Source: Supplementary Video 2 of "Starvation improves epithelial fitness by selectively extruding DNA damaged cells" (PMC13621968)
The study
The authors grow confluent monolayers of MDCKII cells (a dog kidney epithelial line) and film them in complete growth medium ("fed") or in Hank's Balanced Salt Solution ("starved"), scoring cells that are eliminated from the layer (extrusion).

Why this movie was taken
By its caption and file order it is the fed condition, in complete medium (DMEM with 10% serum), the comparison for a starved movie; the frames carry no condition label. Single panel, widefield phase contrast, 20x objective, no fluorescent marker. One image every 10 min; the printed clock (h:min) runs from 00:00 to 04:00. No scale bar is visible. In the authors' scoring, an extruding cell rounds up, turns phase-white, and floats off or stays attached on the monolayer surface; a dividing cell rounds up and gives two daughters that rejoin the layer. Cells already extruded at the start were not counted.

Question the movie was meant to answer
In complete medium, do cells leave the monolayer during the 4 h, and if so how many and when?

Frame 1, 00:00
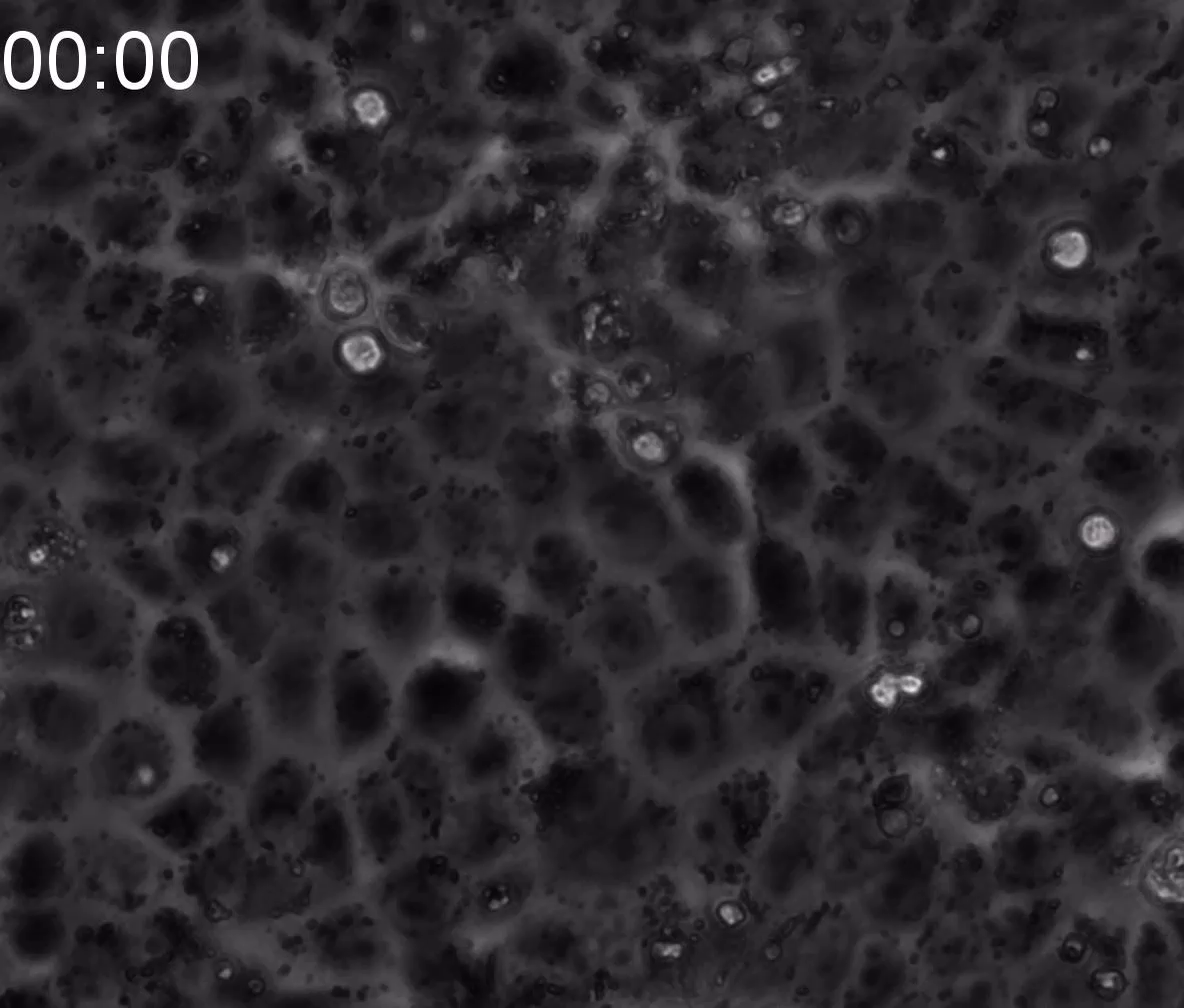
This is a confluent MDCKII epithelium, a single layer of kidney tubule cells normally held together by E-cadherin adherens junctions and sealed by tight junctions, with actomyosin tension shared across the sheet. Such a layer balances division against loss. In work on other epithelia and on MDCK, crowded or dying cells are squeezed out apically while neighbours contract an actomyosin ring beneath them, so the barrier stays closed. The experiment asks how nutrient supply affects that loss; this movie, apparently the fed condition, should give the baseline.

At the start the sheet is continuous, with closely packed polygonal cells of varied size and no open gap. Brighter bands between some cells probably reflect uneven cell height, since contrast here comes from thickness and refractive index. Several compact, phase-bright round cells stand out, including one lying beside a duller, granular round cell in the close-up. The brightest ones probably sit on the apical surface, having been extruded before filming, so they would not count as new losses. A single frame cannot exclude mitotic rounding: a dividing cell should yield two daughters that rejoin the sheet. Smaller bright clusters and fragments are probably remnants of earlier dead cells. New extrusion must be judged from flat cells that later round and brighten.

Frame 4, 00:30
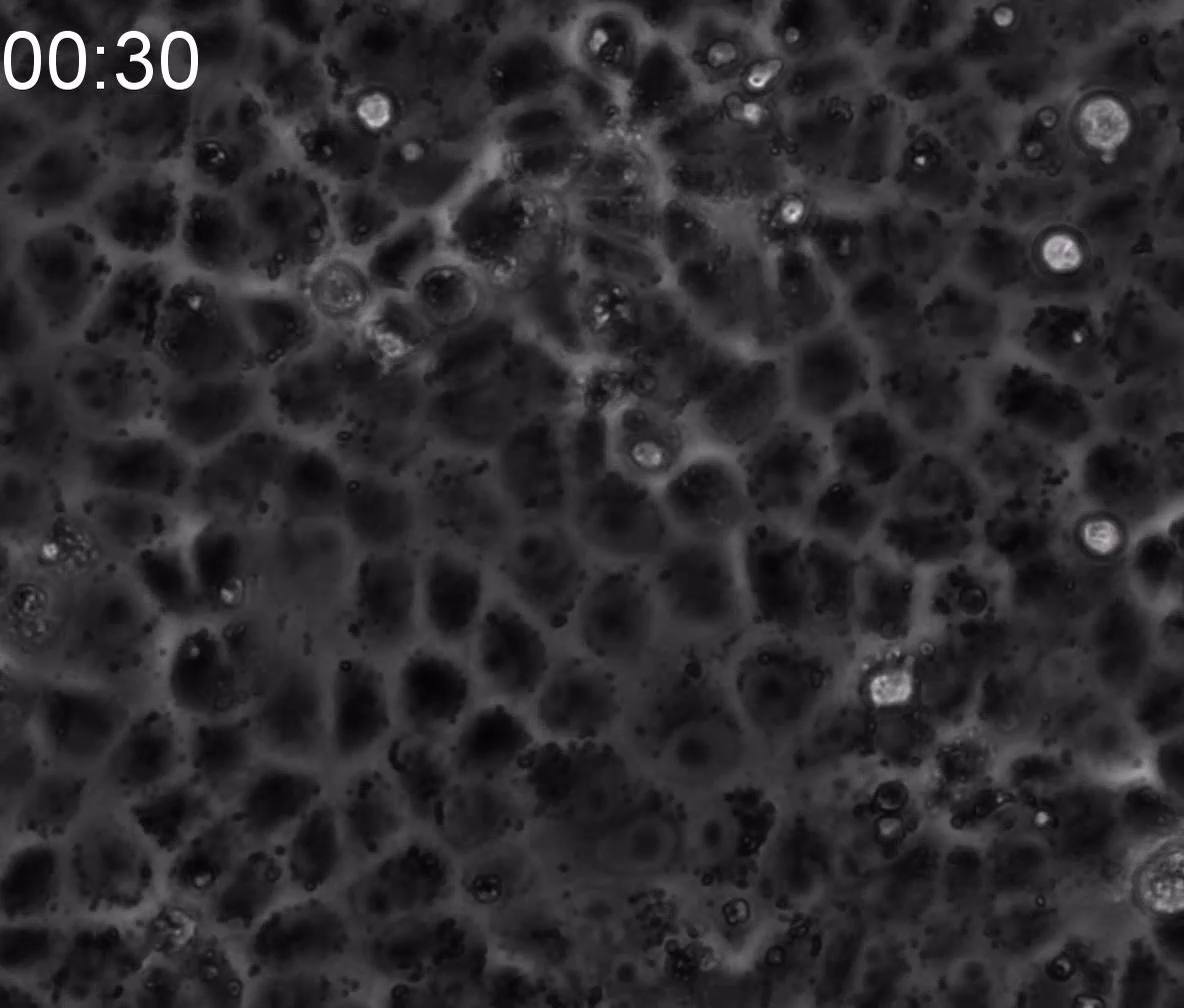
The sheet stays closed over this half hour, but one cell near the lower left is probably starting to leave it. A flat, dark cell there carries a small bright granule at 00:20 and is ruffled with blebs and granules by 00:30, as a cell dying in place would be, although settled debris is not excluded. Elsewhere cells keep their polygonal packing while shifting shape slightly, as expected of living neighbours remodelling junctions under shared tension.

A cell already rounded at the start, beside the dull granular one, holds its compact form to 00:10, then breaks into a dim, granular cluster by 00:30. Producing no daughters, it was probably a dying, previously extruded cell rather than a mitotic one. Two bright round cells toward the right edge persist undivided, and a two-lobed bright remnant right of centre draws into one compact body; all are older losses.

A large round cell appears at 00:20, initially defocused, and shifts sideways by 00:30. No cell rounds up beneath it, so it probably drifted in. Near the fragmenting cell, two separate dark neighbours lie side by side; one has had a sharp rounded outline since 00:20 and could be entering mitosis or beginning to extrude.

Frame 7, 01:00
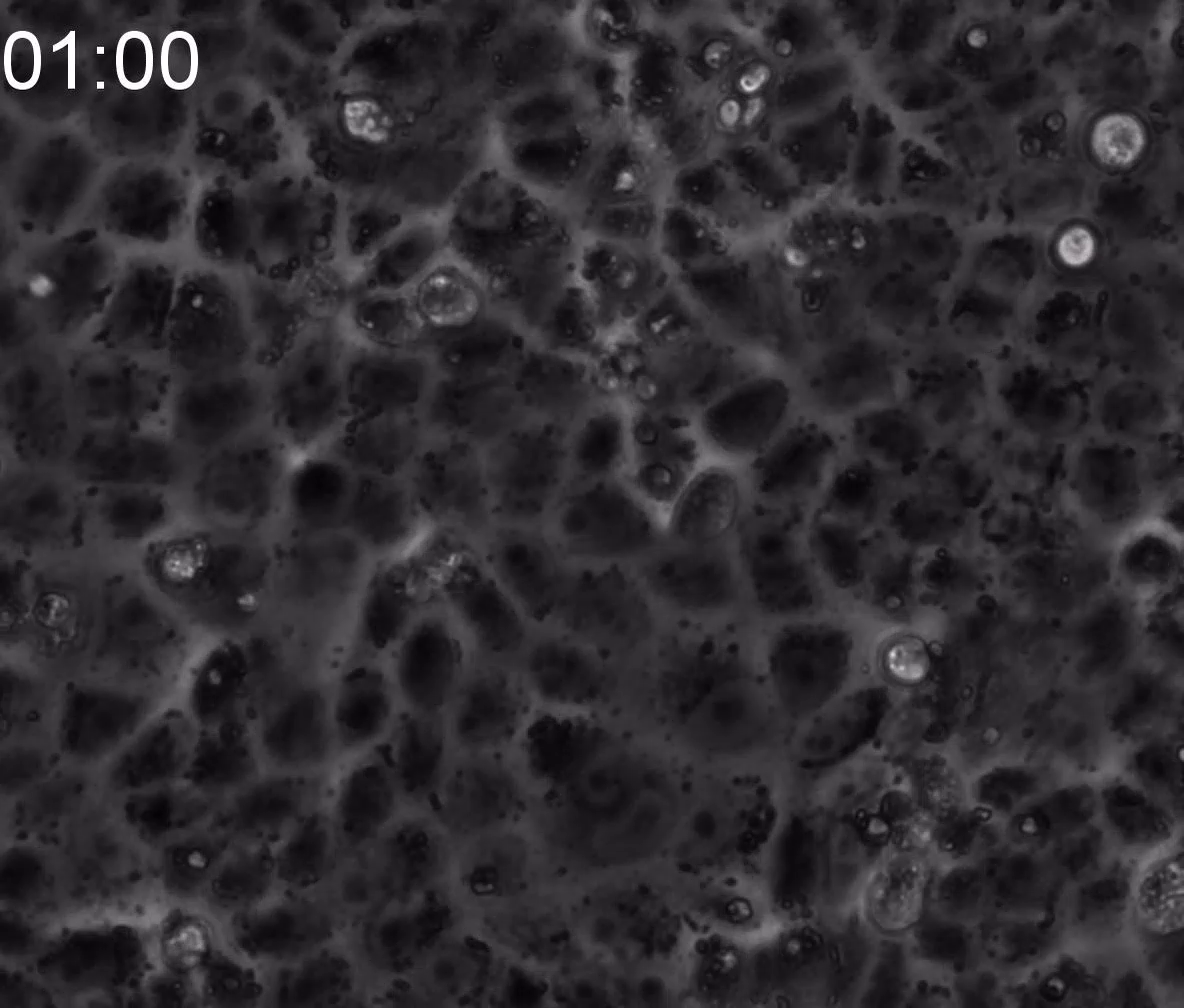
The sheet stays closed while several cells begin to leave it. At the lower left, the blebbing cell rounds up by 00:40 and stays bright and vesicular to 01:00, a probable first loss. Left of centre, a dark cell packed among its neighbours gains a faint curved rim at 00:40 and is covered in blebs by 00:50, with elongated neighbours pressing around it at 01:00. Because the change starts within a cell of the layer, it is probably dying in place rather than receiving debris.

The rounded, dark cell flagged at 00:30 becomes granular and moderately bright by 01:00 without producing daughters, which favours extrusion over mitosis, though it is not yet fully phase-white. Its separate neighbour also turns granular. If these cells are being expelled, neighbours are probably tightening actomyosin beneath them. Near the centre another cell has a smooth, sharp outline but remains dim, so its fate is open. At the lower right a large, granular oval body appears at 01:00 over cells that looked flat at 00:50; it may have been extruded there or settled.

Cells already shed decay: one near the right edge dims into a granular ghost by 00:50 and is gone at 01:00, suggesting membrane rupture, and the older dull granular cell fades.

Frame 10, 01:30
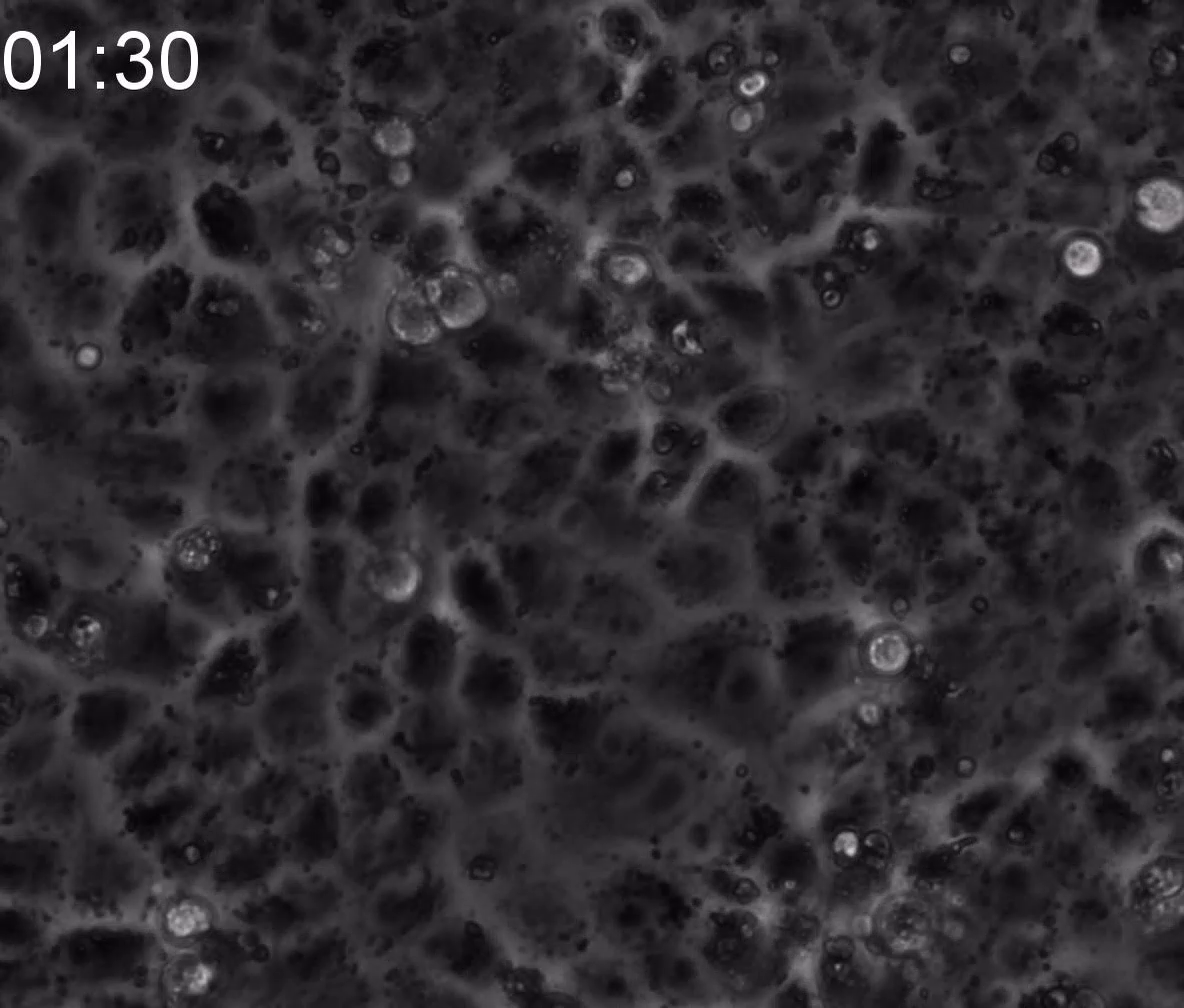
The sheet now appears to be expelling several cells while staying closed. Left of centre, the blebbing cell has become round by 01:10 and stays so at 01:20. By 01:30 a bright, slightly defocused sphere, probably the same cell, lies most of a cell width to one side, and a dark cell occupies the vacated site. No gap opens, consistent with neighbours sealing beneath it, though actomyosin is not visible here.

In the upper left, the granular rounded cell and its darker neighbour become a bright, touching pair by 01:20. The two were already separate dark cells an hour earlier and no division occurred between them, so two neighbours are probably leaving together. Between them and the midline, a body beside old remnants condenses and brightens, a weaker candidate because debris was already there.

In the lower right, the large granular body compacts at 01:10, then swells into a pale, granular ghost without dividing, so it was probably dying. Near the lower left, two bright vesicular bodies lie where one cell had rounded; they could be fragments, a second dying cell or debris. The central cell that had rounded looks flatter again, weakening the case for its loss.

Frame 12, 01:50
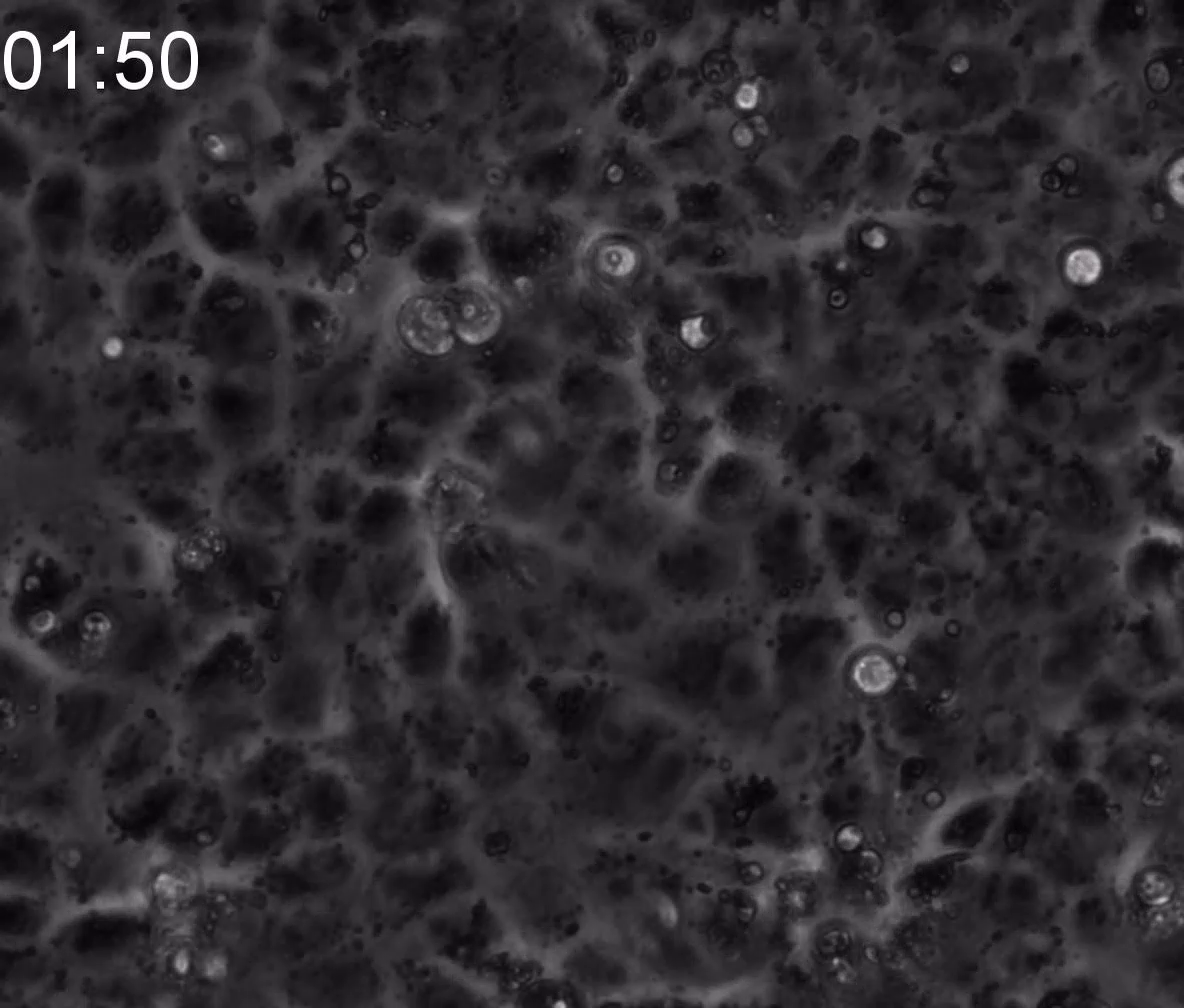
The monolayer probably completes one loss. The sphere left of centre, which blebbed, rounded and moved off its site, is gone by 01:40 and leaves continuous cells behind. It probably floated off, one of the outcomes the authors score as extrusion. Beside that site, a low granular patch with a blebbed edge appears among packed cells at 01:50, so another cell there may be starting to die.

Other expelled cells stay attached and deteriorate. The touching pair in the upper left remains round for another 20 min, becoming more vesicular without flattening back into the layer, which strengthens the reading of two neighbours extruded together. The smaller candidate beside them rounds up further, with a bright core inside a dimmer rim, as a shrinking, dying cell might.

The sharply round, bright body right of centre was already bright at 00:00, so it belongs to the earlier losses. Granular bodies that appear elsewhere at 01:40 and 01:50 have no local rounding before them and are probably loose remnants. Near the lower left, the two rounded bodies dim and fragment without forming respread daughters.

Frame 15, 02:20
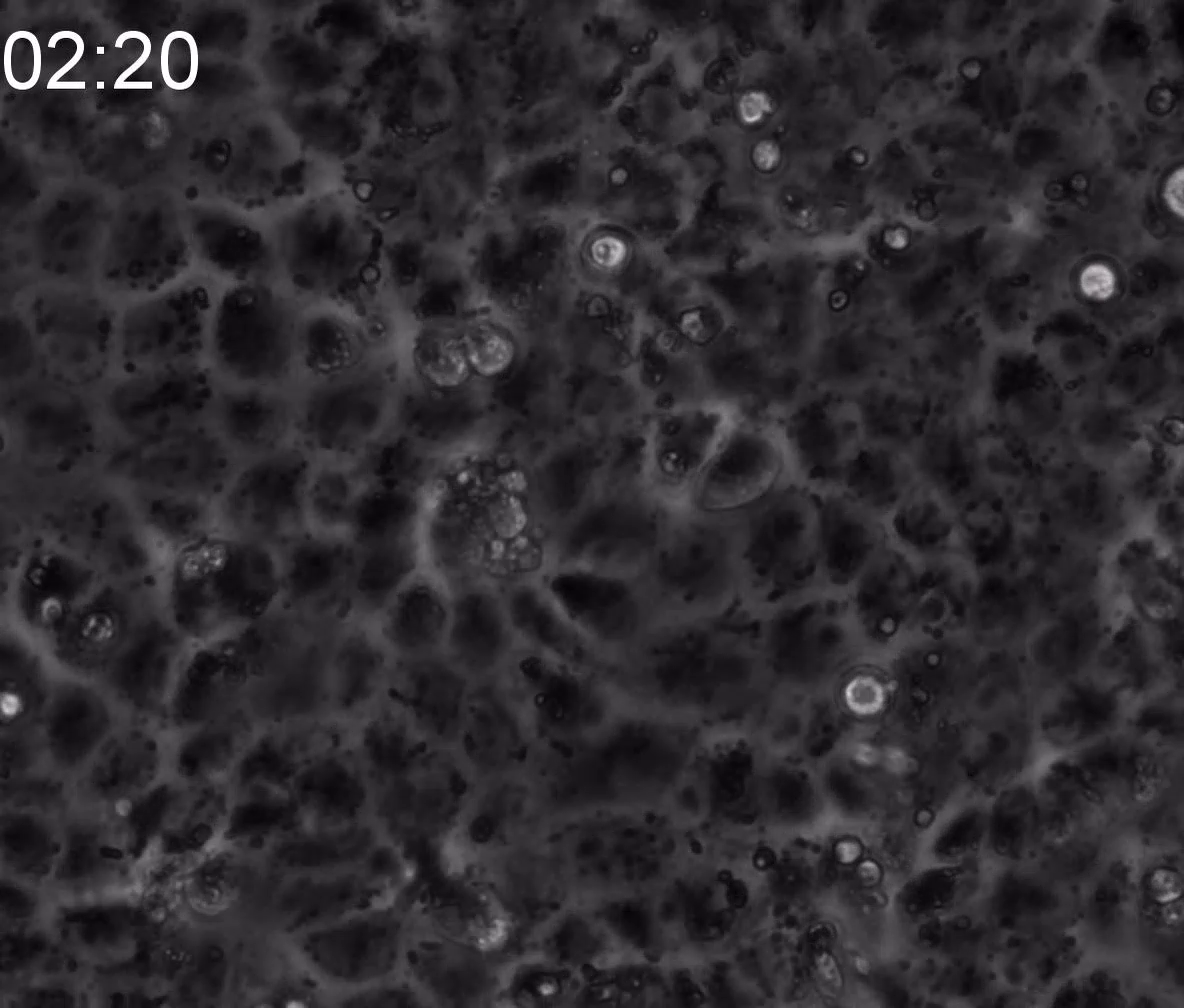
The sheet is probably losing another cell just left of centre, this time with violent blebbing. The low granular patch at 01:50 becomes by 02:00 a rounded lobe ringed by blebs, while a dark cell beside it rounds into a second, smoother lobe. By 02:20 the first has broken into a cluster of vesicles and the second has dimmed back toward the dark tone of the layer, so one loss is better supported than two. Speed and form suggest apoptosis, in which caspase-cleaved ROCK1 drives blebbing [PMC8087448]; no caspase or actin marker tests that here. Neighbours on the lower side become wedge-shaped and point toward the site, as if drawn in to close it, and no open gap shows.

The touching pair stays round and granular without respreading, further favouring extrusion. The candidate to its right condenses, keeping a bright core. Near the centre, the same cell that rounded around 00:50 and then relaxed regains a smooth, sharp oval outline. A second rounding with no division between makes ordinary mitosis less likely, though mitotic entry and early extrusion both remain possible. Near the bottom, granular material already present earlier brightens against a dark cell by 02:20 and could be a corpse or settled debris.

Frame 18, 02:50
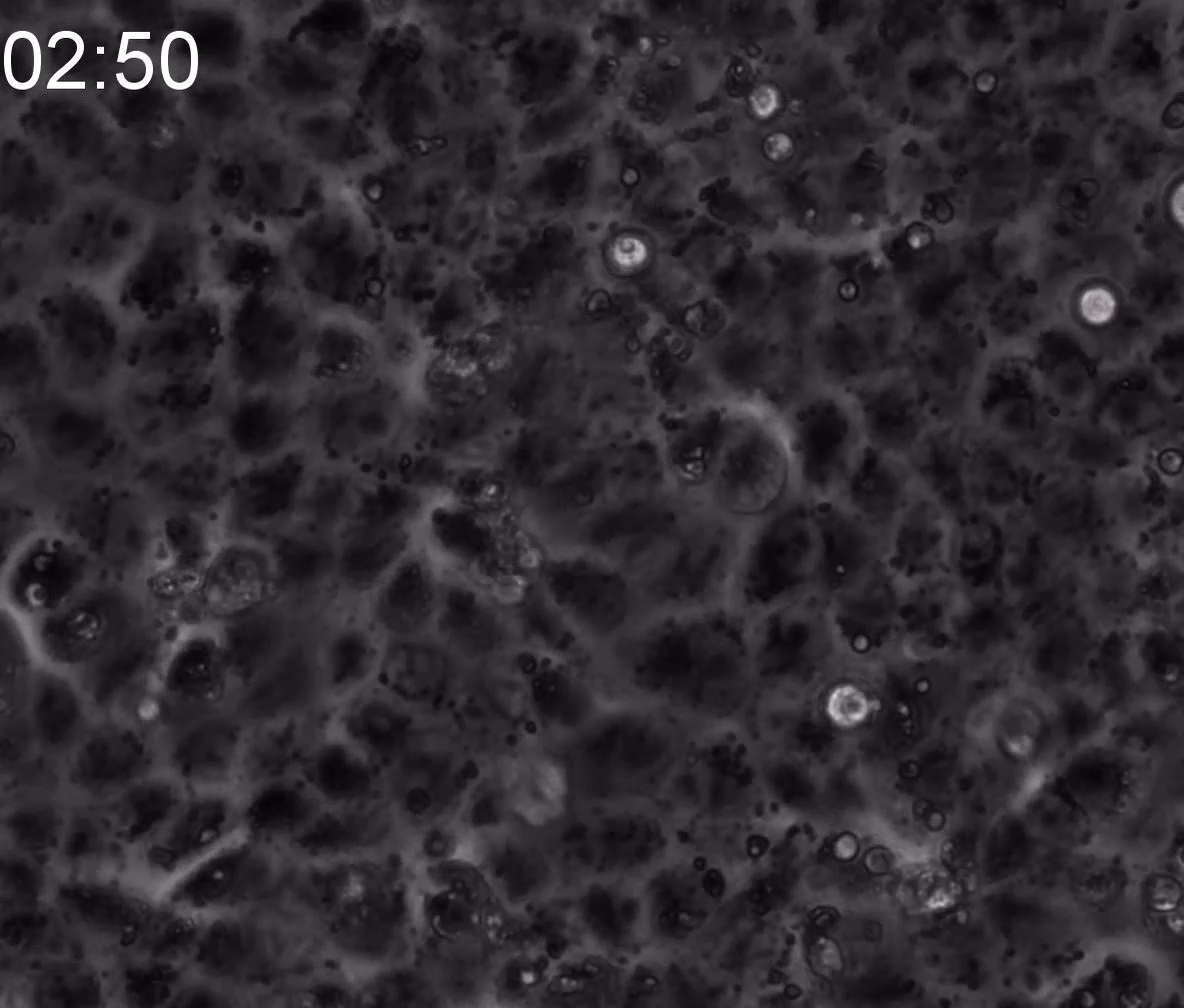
The monolayer clears away dying cells while probably beginning to lose more. In the upper left, one of the touching pair slumps and dims from 02:30 while the other stays round to 02:40; both collapse into a dim, granular cluster by 02:50. Daughters would have respread, so this strongly favours two extruded cells, their membranes probably now failing. Left of centre, the blebbing remains shrink and shift aside as a dark cell occupies part of their site. The sheet stays closed there, consistent with neighbours sealing beneath the loss.

At the left, a dark cell beside older granular remains gains a smooth, rounded outline by 02:40 and turns granular and brighter within 10 min, making it a new extrusion candidate. At the lower right, a dark, angular cell present at 02:30 is replaced by a large, round, granular body at 02:40, which brightens on one side by 02:50. That in-place change favours a dying cell over settled debris, though debris landing there is possible.

The oval cell near the centre becomes rounder but neither brightens fully nor divides, so mitosis and early extrusion both remain possible. Blurred bodies elsewhere are probably floating above the layer and should not count as local losses.

